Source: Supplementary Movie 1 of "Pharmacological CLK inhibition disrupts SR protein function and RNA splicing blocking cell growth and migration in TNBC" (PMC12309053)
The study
The authors treat human triple-negative breast cancer cell lines with T-025, an inhibitor of the CLK kinases that phosphorylate SR splicing factors, and test what it does to proliferation, migration, the cell cycle and RNA splicing.

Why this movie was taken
It belongs to a set of three from the random cell migration assay in MDA-MB-231 cells: 0.1% DMSO (vehicle control), 500 nM T-025 and 1 µM T-025, each for 24 h before imaging. The file has no descriptive caption and no treatment label; from the file order this is most likely the DMSO control, but that is not certain. Cells were plated on collagen-coated wells. Nuclei are stained with Hoechst-33342 (white on black); cell bodies are not labelled. Single panel, 20x objective, live at 37 °C. The methods give one image every 15 min for 15 h; this file has 50 frames and no printed clock, so the exact time span is unsure. Scale bar 100 µm.

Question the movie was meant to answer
How much do the cells, followed by their nuclei, move over the recording in this condition, for comparison with the other conditions?

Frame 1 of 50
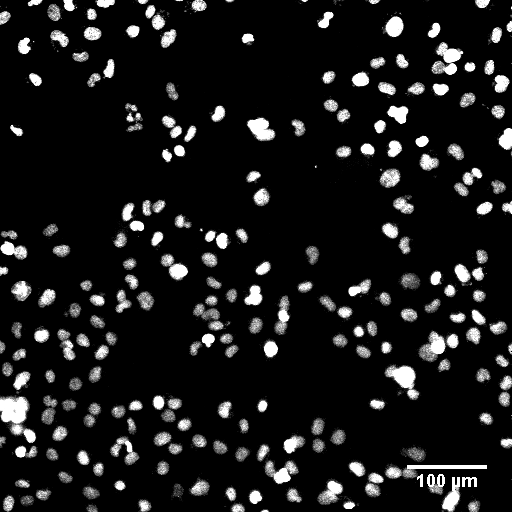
These MDA-MB-231 cells are mesenchymal-like breast cancer cells that, in other work, have weak cell-cell adhesion and crawl individually. Integrins grip the collagen, actin polymerisation pushes the front forward, and myosin II contraction retracts the rear and helps carry the nucleus along. Hoechst labels only DNA, so each nucleus stands in for its unseen cell body. The assay asks whether blocking CLK kinases, and so SR-protein phosphorylation and splicing, alters this movement. This field is probably the vehicle control, which would supply the baseline.

The population starts as a subconfluent, uneven layer of roughly two hundred or more cells, with loose groups around wide areas without nuclei, so many cells probably have room to move. Most nuclei are smooth interphase ovals about 15–20 µm long. Several are indented or lobed, common in this aneuploid line, though touching neighbours can look the same. A few much larger nuclei may be polyploid or well spread. The brightest compact nuclei could be mitotic, dying or rounded up, and saturation hides the chromatin detail that would separate these. One cluster of small DNA pieces in the upper left suggests a fragmented, probably apoptotic or multi-micronucleated cell. Motility cannot be judged until these nuclei are followed over time.

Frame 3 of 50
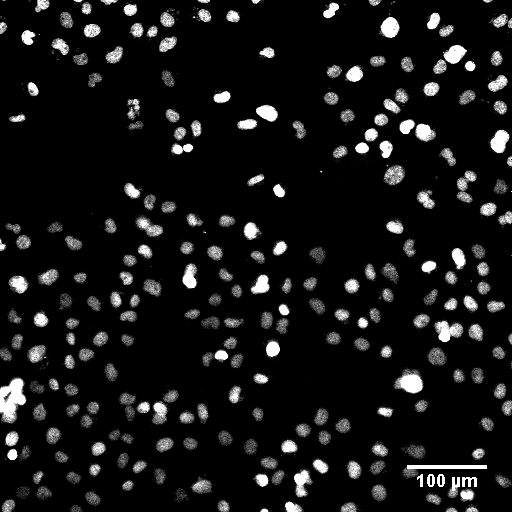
The cells are actively crawling, each largely on its own course. Most nuclei move by about 4–22 µm over two intervals, with a median near 11 µm. At the stated 15 min per image that is roughly 10–40 µm/h, close to mean speeds reported elsewhere for this line, about 23 µm/h in collagen and 34 µm/h on plastic [PMC10752880]. Neighbours mostly move in different directions, as expected from weak cell-cell adhesion and independently polarised actin fronts; the only field-wide motion is a shift of about 4 µm in the first interval, probably stage settling rather than collective migration.

Contacts between cells are short-lived: two bright overlapping nuclei near the upper centre come fully apart, and the three-lobed body in the upper right resolves into separate ovals. Some shapes I described as possibly lobed were therefore touching neighbours. The dense clump at the left edge loosens and opens gaps, probably as its cells rearrange.

The fragmented DNA cluster barely moves, which fits a dying or poorly motile cell. Many nuclei look dimmer, more likely from bleaching or focus than from chromatin change. No division is clear yet.

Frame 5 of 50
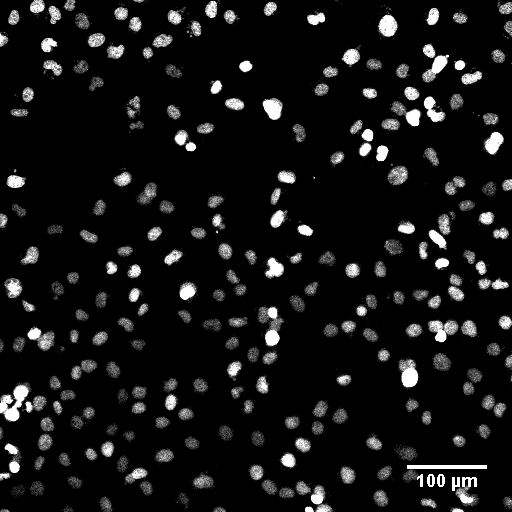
The cells keep crawling, and differences in motility between them are now clear. At the central gap, two neighbouring cells enter the open space one behind the other, their nuclei advancing about 35–40 µm over two intervals. Just above them, two cells pass in opposite directions. At 15 min per image the fastest reach roughly 70 µm/h, so my earlier 10–40 µm/h was too low for the quickest cells. The very large nucleus beside the gap and the fragmented-DNA cell move only a few micrometres, so large or damaged cells may be less motile.

On the right, one fast nucleus changes from an oval to a spindle roughly along its path, probably as cytoskeletal forces squeeze and pull it through the cell.

Overlaps remain temporary: a bright body in the upper right separates into two unequal nuclei, and a dim nucleus emerges beside the very bright one at lower right. Their unequal signals favour cells sliding apart over mitosis. No division is clear.

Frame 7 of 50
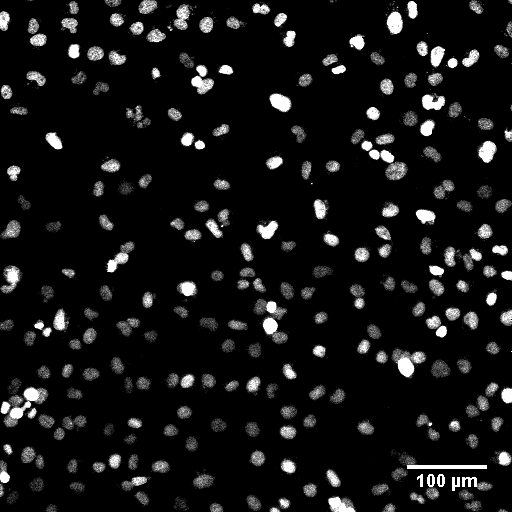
The cells continue to migrate persistently, and the first good candidates for division appear. The two cells crossing the central gap hold their course, the upper nucleus advancing about 50 µm and the lower about 35 µm. On the left, a bright nucleus crosses open space by roughly 70 µm over the two intervals, so my 70 µm/h ceiling was too low: it exceeds 100 µm/h if the 15 min interval is right, which would be unusually fast for this line. Such runs probably reflect a stable actin-driven front.

The spindle-shaped nucleus on the right broadens again as it slows, so its deformation was reversible, probably because squeezing forces eased.

A compact bright nucleus near the upper centre gives way to two small, similarly bright bodies; a second, at the left, does the same. Their matched size and brightness fit chromosome segregation better than cells sliding apart, though no metaphase plate is resolved. The fragmented-DNA cell stays almost in place.

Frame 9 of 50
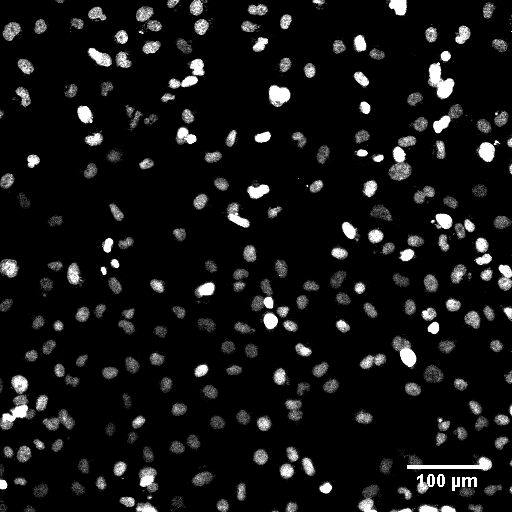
The population keeps migrating while dividing, and the case for division is now stronger. Beside the very large nucleus near the gap, two matched compact bodies separate steadily, from about 14 to 17 to 22 µm, and become short ovals. This fits sister chromatin being carried apart in late mitosis better than two crawling cells separating. On the left, another compact bright nucleus gives way to a small matched pair about 15 µm apart, probably a new division. The left-hand pair from my last note widens from about 13 to 28 µm in one interval and both bodies become less bright, as expected if these are daughters whose chromatin is decondensing.

Speeds vary within a cell as well as between cells. In the gap, the upper nucleus advances another 45 µm, while the lower covers about 16 µm and then nearly stops, probably as its front loses traction or repolarises. A bright two-lobed body near the centre travels roughly 50 µm without separating, which favours one lobed or binucleate cell. The very large nucleus and the fragmented-DNA cell remain nearly stationary.

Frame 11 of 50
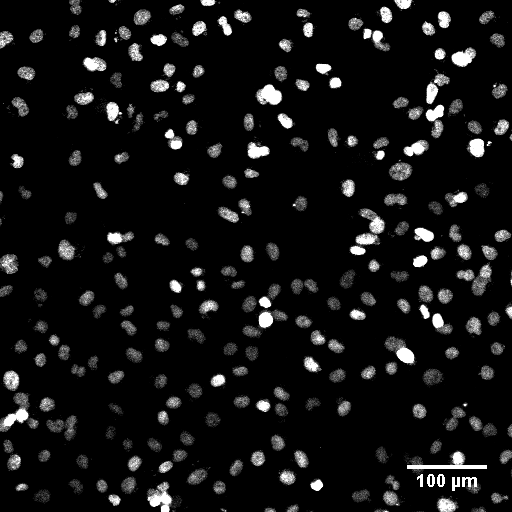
Daughter cells from the recent divisions are now separating and probably re-entering interphase. Beside the stationary, very large nucleus, the matched pair moves from about 22 to 35 to 39 µm apart, and both nuclei become rounder and one clearly dimmer, as expected when chromatin decondenses. By now this is probably daughters crawling apart rather than spindle movement. The left-hand pair also dims, strengthening my reading of it as a division.

Two more divisions are likely. The bright oval just above the large nucleus gives way to two compact bodies about 13 µm apart, and near the centre a small matched pair about 17 µm apart emerges beside a bean-shaped nucleus it probably overlapped.

Migration remains intermittent: in the upper gap, one nucleus barely moves over one interval, then jumps roughly 40 µm in the next if correctly matched. The bright lobed body travels another 50 µm without splitting, still favouring one lobed or binucleate cell.

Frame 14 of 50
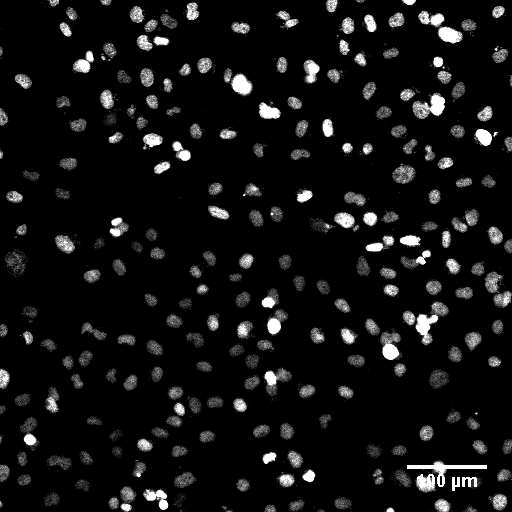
Daughter cells do not simply keep crawling apart. The matched pair beside the large, nearly stationary nucleus closes from about 39 to 26 µm, with both nuclei still small and rounded. My reading of steady dispersal was therefore too simple: they may be turning independently, or still be joined by an intercellular bridge that Hoechst would not show.

Divisions probably continue. At lower right of the gap, a bright compact oval yields two matched bodies about 12 µm apart. On the left, a bar-like body splits into two short parallel bars about 13 µm apart, resembling anaphase chromatin. The division I proposed just above the large nucleus is now firmer: the bright group resolves into a passing, larger neighbour and two small nuclei about 26–28 µm apart, matched in size and dimness as daughters should be. Both are lobed, perhaps because their chromosomes were gathered unevenly as the nuclei reformed.

In the central gap, one cell travels roughly 60 µm, its nucleus tapering backward to a bright speck and becoming very faint. Rear tension may be stretching out a chromatin-containing bleb; nuclear rupture is possible, but defocus could also explain the fading.

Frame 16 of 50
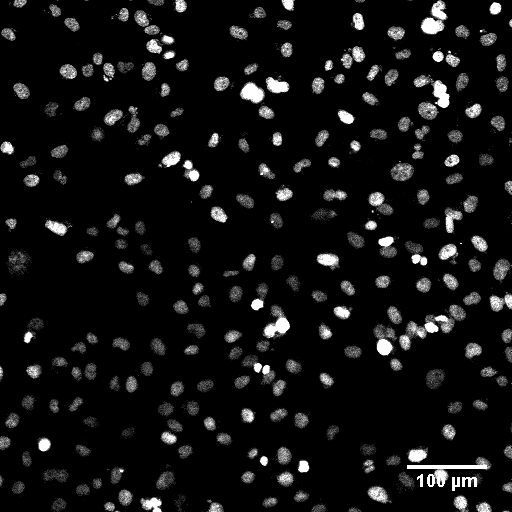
The cells keep dividing as they crawl, and some daughters move apart again. The pair beside the large, nearly stationary nucleus widens steadily from about 26 to 30 to 34 µm, so their approach was temporary. This favours independent turning, although a flexible bridge remains possible.

Two new divisions are likely: near the lower centre, one bright compact body becomes a pair about 9, then 11 µm apart, and another below it yields two small bodies about 18 µm apart. At the far left, an oval nucleus turns patchy, then small and bright, suggesting mitotic entry or dying chromatin.

The pair at the gap's lower right stays compact at 10–12 µm, weakening my anaphase reading: it could be paused daughters, overlap or apoptotic fragments. On the left, the parallel bars give way to dimmer nuclei, consistent with decondensation.

The faint nucleus in the gap slows to roughly 13 µm of travel and keeps a smooth outline, which argues against frank rupture. Its trailing speck draws in, probably as rear tension eases.

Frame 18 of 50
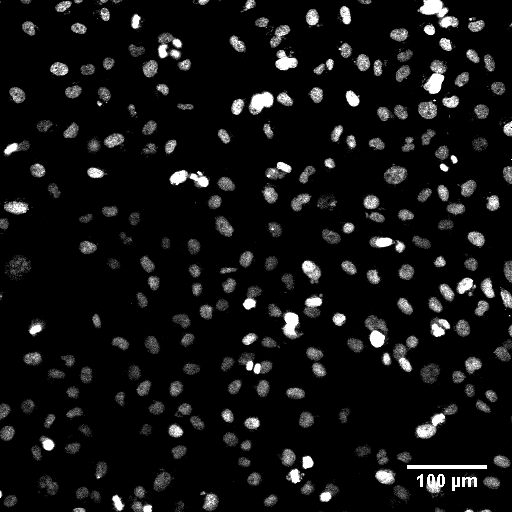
A cell right of the stationary, very large nucleus passes through mitosis in a readable sequence, the clearest division so far. Its oval, patchy nucleus first condenses into a short dense bar, consistent with chromosomes aligned on a metaphase plate. One frame later, two parallel bars lie about 16 µm apart, separated at right angles to that plate, as expected when anaphase spindle forces pull sister chromatids apart.

I was too doubtful about the compact pair at the gap's lower right: its bodies move from about 10 to 26 to 53 µm apart and dim, so they are probably daughters that paused before crawling away. The lower-centre pair travels together but stays about 10 µm apart, so it could be late mitosis or dying chromatin. Below it, an oval nucleus becomes bright and ragged, perhaps entering mitosis.

The faint gap nucleus shortens and moves only about 16 µm, probably as traction relaxes; its persistent faintness leaves rupture unresolved.

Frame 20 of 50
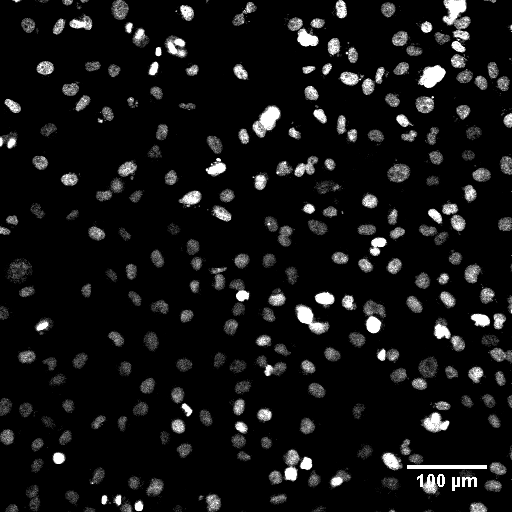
Cells are completing mitosis quickly and resuming crawling, so this population is clearly cycling. The anaphase pair right of the very large nucleus separates from 16 to about 32 and then 54 µm, and its bars become dim, rounded nuclei. That confirms the division: chromatin decondenses as nuclei reform, and separation this wide exceeds usual spindle travel, so the daughters are probably respreading and crawling apart.

Other cells are at different stages, as in an unsynchronised population. In the lower left, a dim oval turns bright and patchy, then becomes a short dense bar, fitting chromosome condensation and alignment on a metaphase plate. Near the bottom edge, an upright bar gives way to two matched bodies about 18 µm apart across its axis, consistent with anaphase. In the upper left, an oval becomes a bright ring, possibly prometaphase, then a compact bar with a smaller body nearby whose origin is unclear.

The lower-centre pair merges into one small bright body, weakening the late-mitosis reading; overlap or dying chromatin remains possible. The faint gap nucleus moves only about 20 µm and stays dim.

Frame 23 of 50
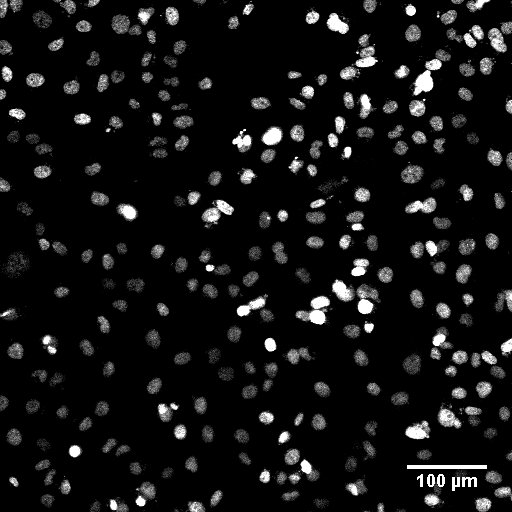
Several cells complete division here, four of them separating in or next to the same frame. In the upper left, the bar that followed the bright ring splits into two bodies about 18 µm apart, which become small, dim nuclei within two frames. Together with the ring, this makes a readable prometaphase-to-telophase course. Near the lower centre, the ragged nucleus from two notes ago yields bodies about 14 µm apart that then dim. In the lower left, the short bar gives two bright masses about 12–15 µm apart, one lying over a neighbour's nucleus, probably anaphase seen in overlap. At the far left, a nucleus that condensed about six frames earlier finally splits, so time from condensation to anaphase varies, here about 90 min. Near the lower centre, another oval becomes bright and compact within one interval, a plausible mitotic entry.

The bright lobed body left of centre travels roughly 45 µm while becoming several lobes and specks. Its movement suggests a living multi-micronucleated cell, although a neighbour could be carrying apoptotic fragments.

The faint gap nucleus has almost stopped and now looks ragged, with specks nearby. That weakens my argument from its smooth outline, making nuclear damage more likely, though defocus remains possible.

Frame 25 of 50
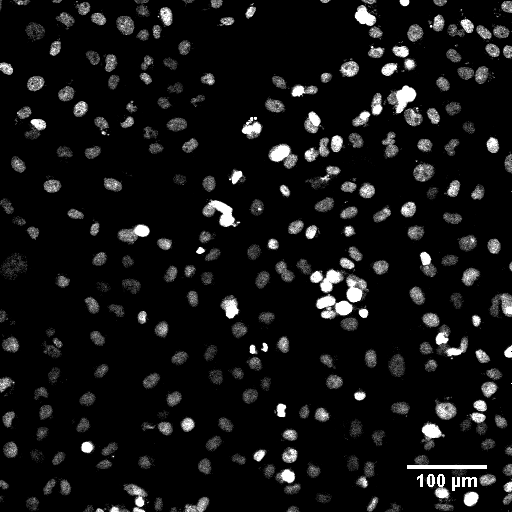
A mitotic candidate from my last note now probably segregates its chromosomes. The bright, compact nucleus near the lower centre becomes knobbly, then gives way to two small, dense bodies about 15 µm apart. This supports anaphase, although their slightly unequal shapes leave fragmentation possible. Just below, another nucleus brightens into a tight two-lobed body, perhaps also dividing.

Right of centre, already crowded bright cells rearrange: overlapping nuclei come apart, and others shift by tens of micrometres to form a ring about 70 µm across. Their compact shape suggests rounded cells, perhaps loosely attached or piled up. Whether they adhere or only meet by chance is unclear.

In the lower left, both bright masses from the split bar dim within one interval, leaving small faint nuclei beside the neighbour they overlapped. At the far left, the late-splitting pair likewise fades into two small dim nuclei. Both changes fit chromatin decondensing as daughter nuclei reform.

The faint gap nucleus creeps roughly 15 µm, still ragged and now beside a brighter streak of specks. Damage remains likely, but the streak could belong to a neighbour.

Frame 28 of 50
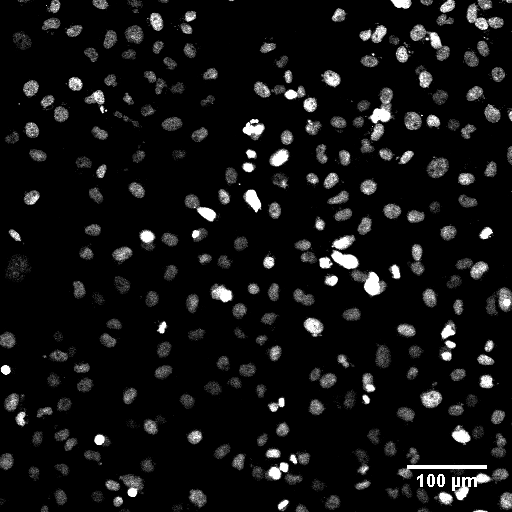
The crowded cells right of centre disperse: the ring breaks open within one interval and its bright nuclei spread over roughly 100 µm, some stretching as they go. This favours a loose, temporary gathering over stable adhesion, as expected of weakly cohesive cells.

Just above the centre, another mitosis is likely. A bright irregular nucleus holds as a short bar for two frames, then gives way to two dense bodies about 16 µm apart, across the bar's axis. This fits a metaphase plate splitting at anaphase. The lower-centre pair stays bright for one more frame, then dims into two small matched nuclei about 19 µm apart that move to about 30 µm, so it was a division and not fragmentation. The two-lobed cell just below it also divides, giving dense bodies about 13 µm apart.

Left of centre, a bright curved, two-lobed body resolves into two large elongated nuclei, about 25, then 48 and 57 µm apart. Their size favours overlapping interphase cells over division.

The faint gap nucleus becomes rounder and travels roughly 45 µm, a bright speck on its trailing side. I leaned too far toward damage: its cell is still crawling, and the raggedness was probably transient deformation or overlap.

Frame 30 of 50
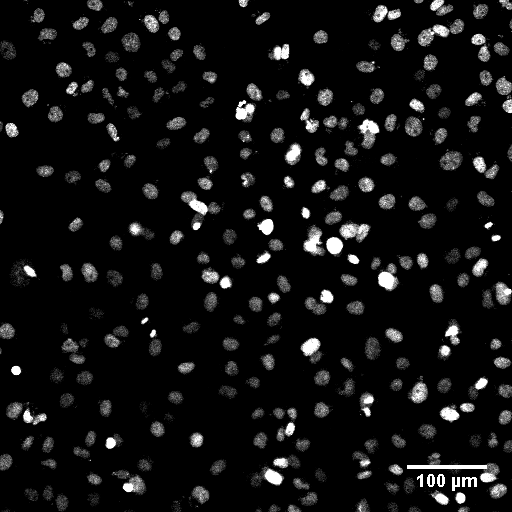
A burst of chromosome segregation occurs here, so several cells are passing through mitosis together even though the population is unsynchronised. Left of the lower centre, a short dense bar gives way within one interval to two small matched bars about 19 µm apart across its axis, as expected when the spindle pulls sister chromatids apart. Near the right edge, a compact nucleus similarly becomes two bodies about 18 µm apart. A third bar, right of centre, splits about 16 µm apart, then probably becomes two of the small dim nuclei seen there one frame later.

The pair just above centre dims and rounds while separating to only about 20 µm. This strengthens my anaphase reading: chromatin is decondensing before the daughters disperse.

Crawling continues alongside division. At the far left, a spindle-shaped nucleus covers about 40 µm in the last interval and overlaps the large faint nucleus, so its cell is probably crawling over or under that neighbour. Right of centre, one elongated bright body gives way to a round nucleus beside an overlapping group.

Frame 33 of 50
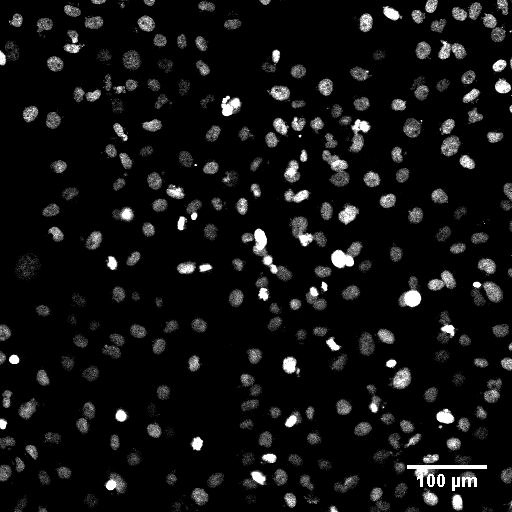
Three more mitoses reach probable chromosome segregation, so cells keep cycling while they crawl. Just below the centre, a compact bright nucleus lengthens into a short bar, then gives way to two dense bodies about 15 µm apart across it, fitting metaphase followed by anaphase. Left of it, another bar splits into a pair that holds at 12–13 µm for two frames. At lower right, a third bar yields bodies about 16 µm apart, which I then lose, probably as chromatin decondenses.

The bright lobed body left of the upper centre now looks like smooth, dense globules moving with a dimmer nucleus, and a similar cluster farther right does the same. I therefore favoured a living multi-micronucleated cell too strongly: a crawling neighbour may be carrying, or have engulfed, apoptotic fragments.

Right of centre, a bright round body travels about 40 µm beside a dim nucleus without dividing, perhaps a dead or rounded cell being carried.

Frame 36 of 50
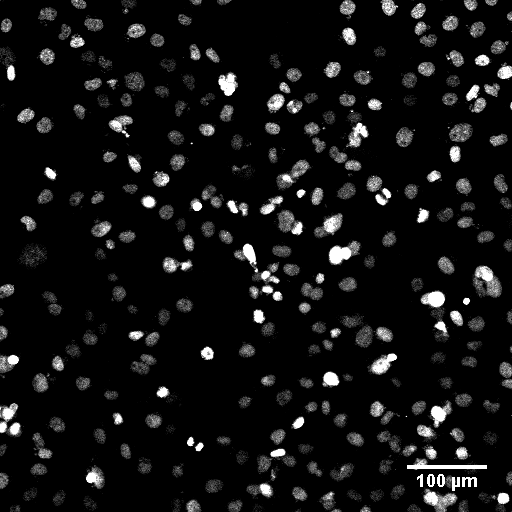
The clearest rapid mitosis so far unfolds right of centre: one cell goes from a textured interphase oval to ragged condensed chromatin, then a straight bar, then two parallel bars about 10 µm apart across it. Condensation, metaphase alignment and early anaphase fall in successive frames, about 45 min at the stated interval, so its spindle probably captured and aligned the chromosomes without a long checkpoint delay. A cell just below follows about one frame behind, its chromatin still compact and unsplit.

At lower left of centre, another bar holds for two frames before yielding matched bodies about 13 µm apart. Nearby, a nucleus brightens into a ring with a dark centre, fitting prometaphase chromosomes arranged around the spindle.

The smooth globule cluster at upper centre moves about 28 µm, and the round body at right about 30 µm while still beside a dim nucleus, strengthening the carried-debris reading. Near the centre, a bright body draws into a teardrop in the last interval, its narrow end and specks pointing the way it has just moved, toward a group of small bright bodies. Dead chromatin being pulled forward by a crawling cell is one explanation.

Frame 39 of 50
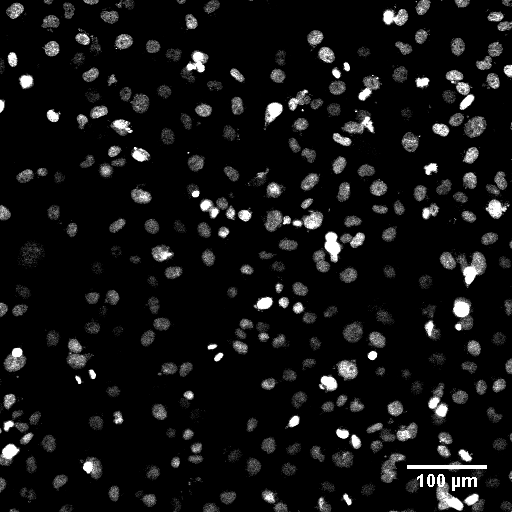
Three cells reach probable anaphase in the same frame after a fast passage through mitosis. At upper right of centre and at lower left, textured interphase nuclei turn bright and ragged, shorten into bars, and become paired bodies about 16 and 18 µm apart in successive frames, repeating the roughly 45 min sequence of my last note. The prometaphase ring tightens, then yields parallel bars that widen from about 8 to 16 µm as the spindle carries sister chromatids apart. The cell that lagged one frame also splits, then stays close and dims, probably decondensing.

The central teardrop moves about 35 µm further toward its specks, then slows and rounds up, as expected if a crawling cell pulled it forward and then let it relax, though the cell body is not visible. In the upper centre, two neighbouring nuclei are replaced within one interval by a saturated teardrop, probably overlap, though sudden chromatin collapse or engulfment is possible.

The globule cluster travels nearly 50 µm while loosening around a nucleus, further supporting carried or engulfed debris.

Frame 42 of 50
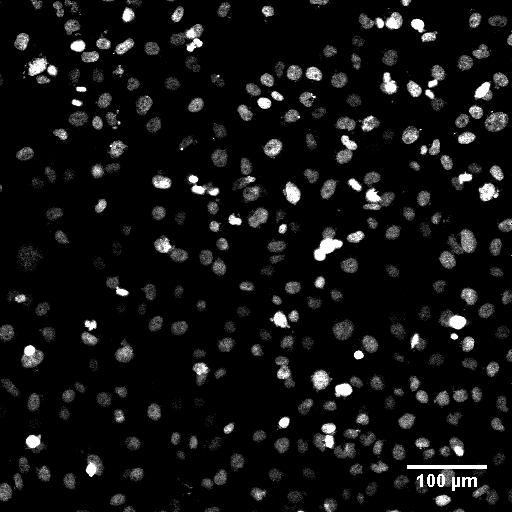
Mitosis keeps following the same quick course. At upper right, two cells go together from ragged condensed chromatin to a short bar, then to paired bodies about 16 µm apart, in successive frames. That fits metaphase followed by anaphase, with chromosome alignment again apparently taking no more than an interval or so. The two pairs then differ: the upper stays bright and about 15 µm apart, while the lower parts to about 23 µm and dims, probably as its nuclei reform and its daughters begin to move off. At upper left, a compact nucleus yields parallel bars about 18 µm apart. At the left, a ragged nucleus has become a bar and another has just condensed, so more cells are probably entering division.

The saturated teardrop in the upper centre was overlap, not chromatin collapse or engulfment: it resolves into a large textured nucleus and a smaller bright one, about 40 and finally 57 µm apart, as the two cells crawl away.

The right-hand globule cluster fades to bright specks on a textured nucleus, perhaps as debris breaks down or leaves focus. Right of centre, a chain of saturated bodies stays bright, so bleaching is not the cause. It turns through more than 90° while staying nearly in place, probably dead or rounded cells swivelled by crawling neighbours.

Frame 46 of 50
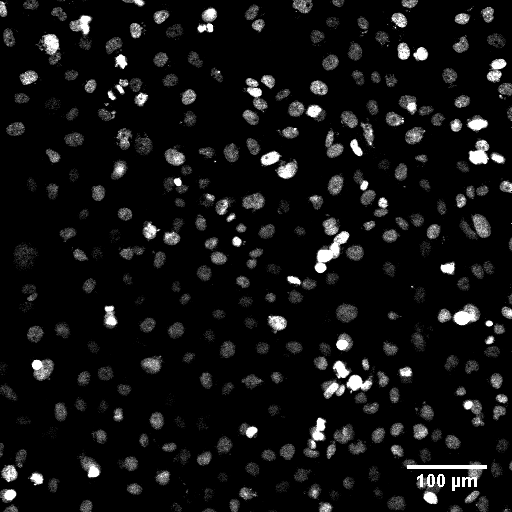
Mitosis continues briskly, and one central cell shows the whole course. Its condensed chromatin opens into a ring, probably prometaphase chromosomes around the spindle, tightens, splits into parallel bars about 16 µm apart, then yields smaller, dimmer bodies about 18 µm apart, each step taking one interval. Near the right edge, an interphase oval similarly becomes a ring, then a compact mass, within two intervals.

Right of centre, two adjacent bars split in the same interval, to about 16 and 14 µm. These pairs then draw slightly closer and dim, probably as spindle movement ends and chromatin decondenses. Pairs also form at upper left, left and lower right.

Not every ragged nucleus divides. The one above these two cells is where the right-hand globule cluster lay; its last saturated specks nearly disappear as it stretches into a spindle. It is more likely a squeezed or damaged nucleus carrying remnants of debris than a mitotic one, so ragged chromatin alone is weak evidence of mitotic entry.

The saturated chain loosens into rounded bodies without leaving its place, while an oval nucleus moves against it, strengthening the dead or rounded-cell reading.

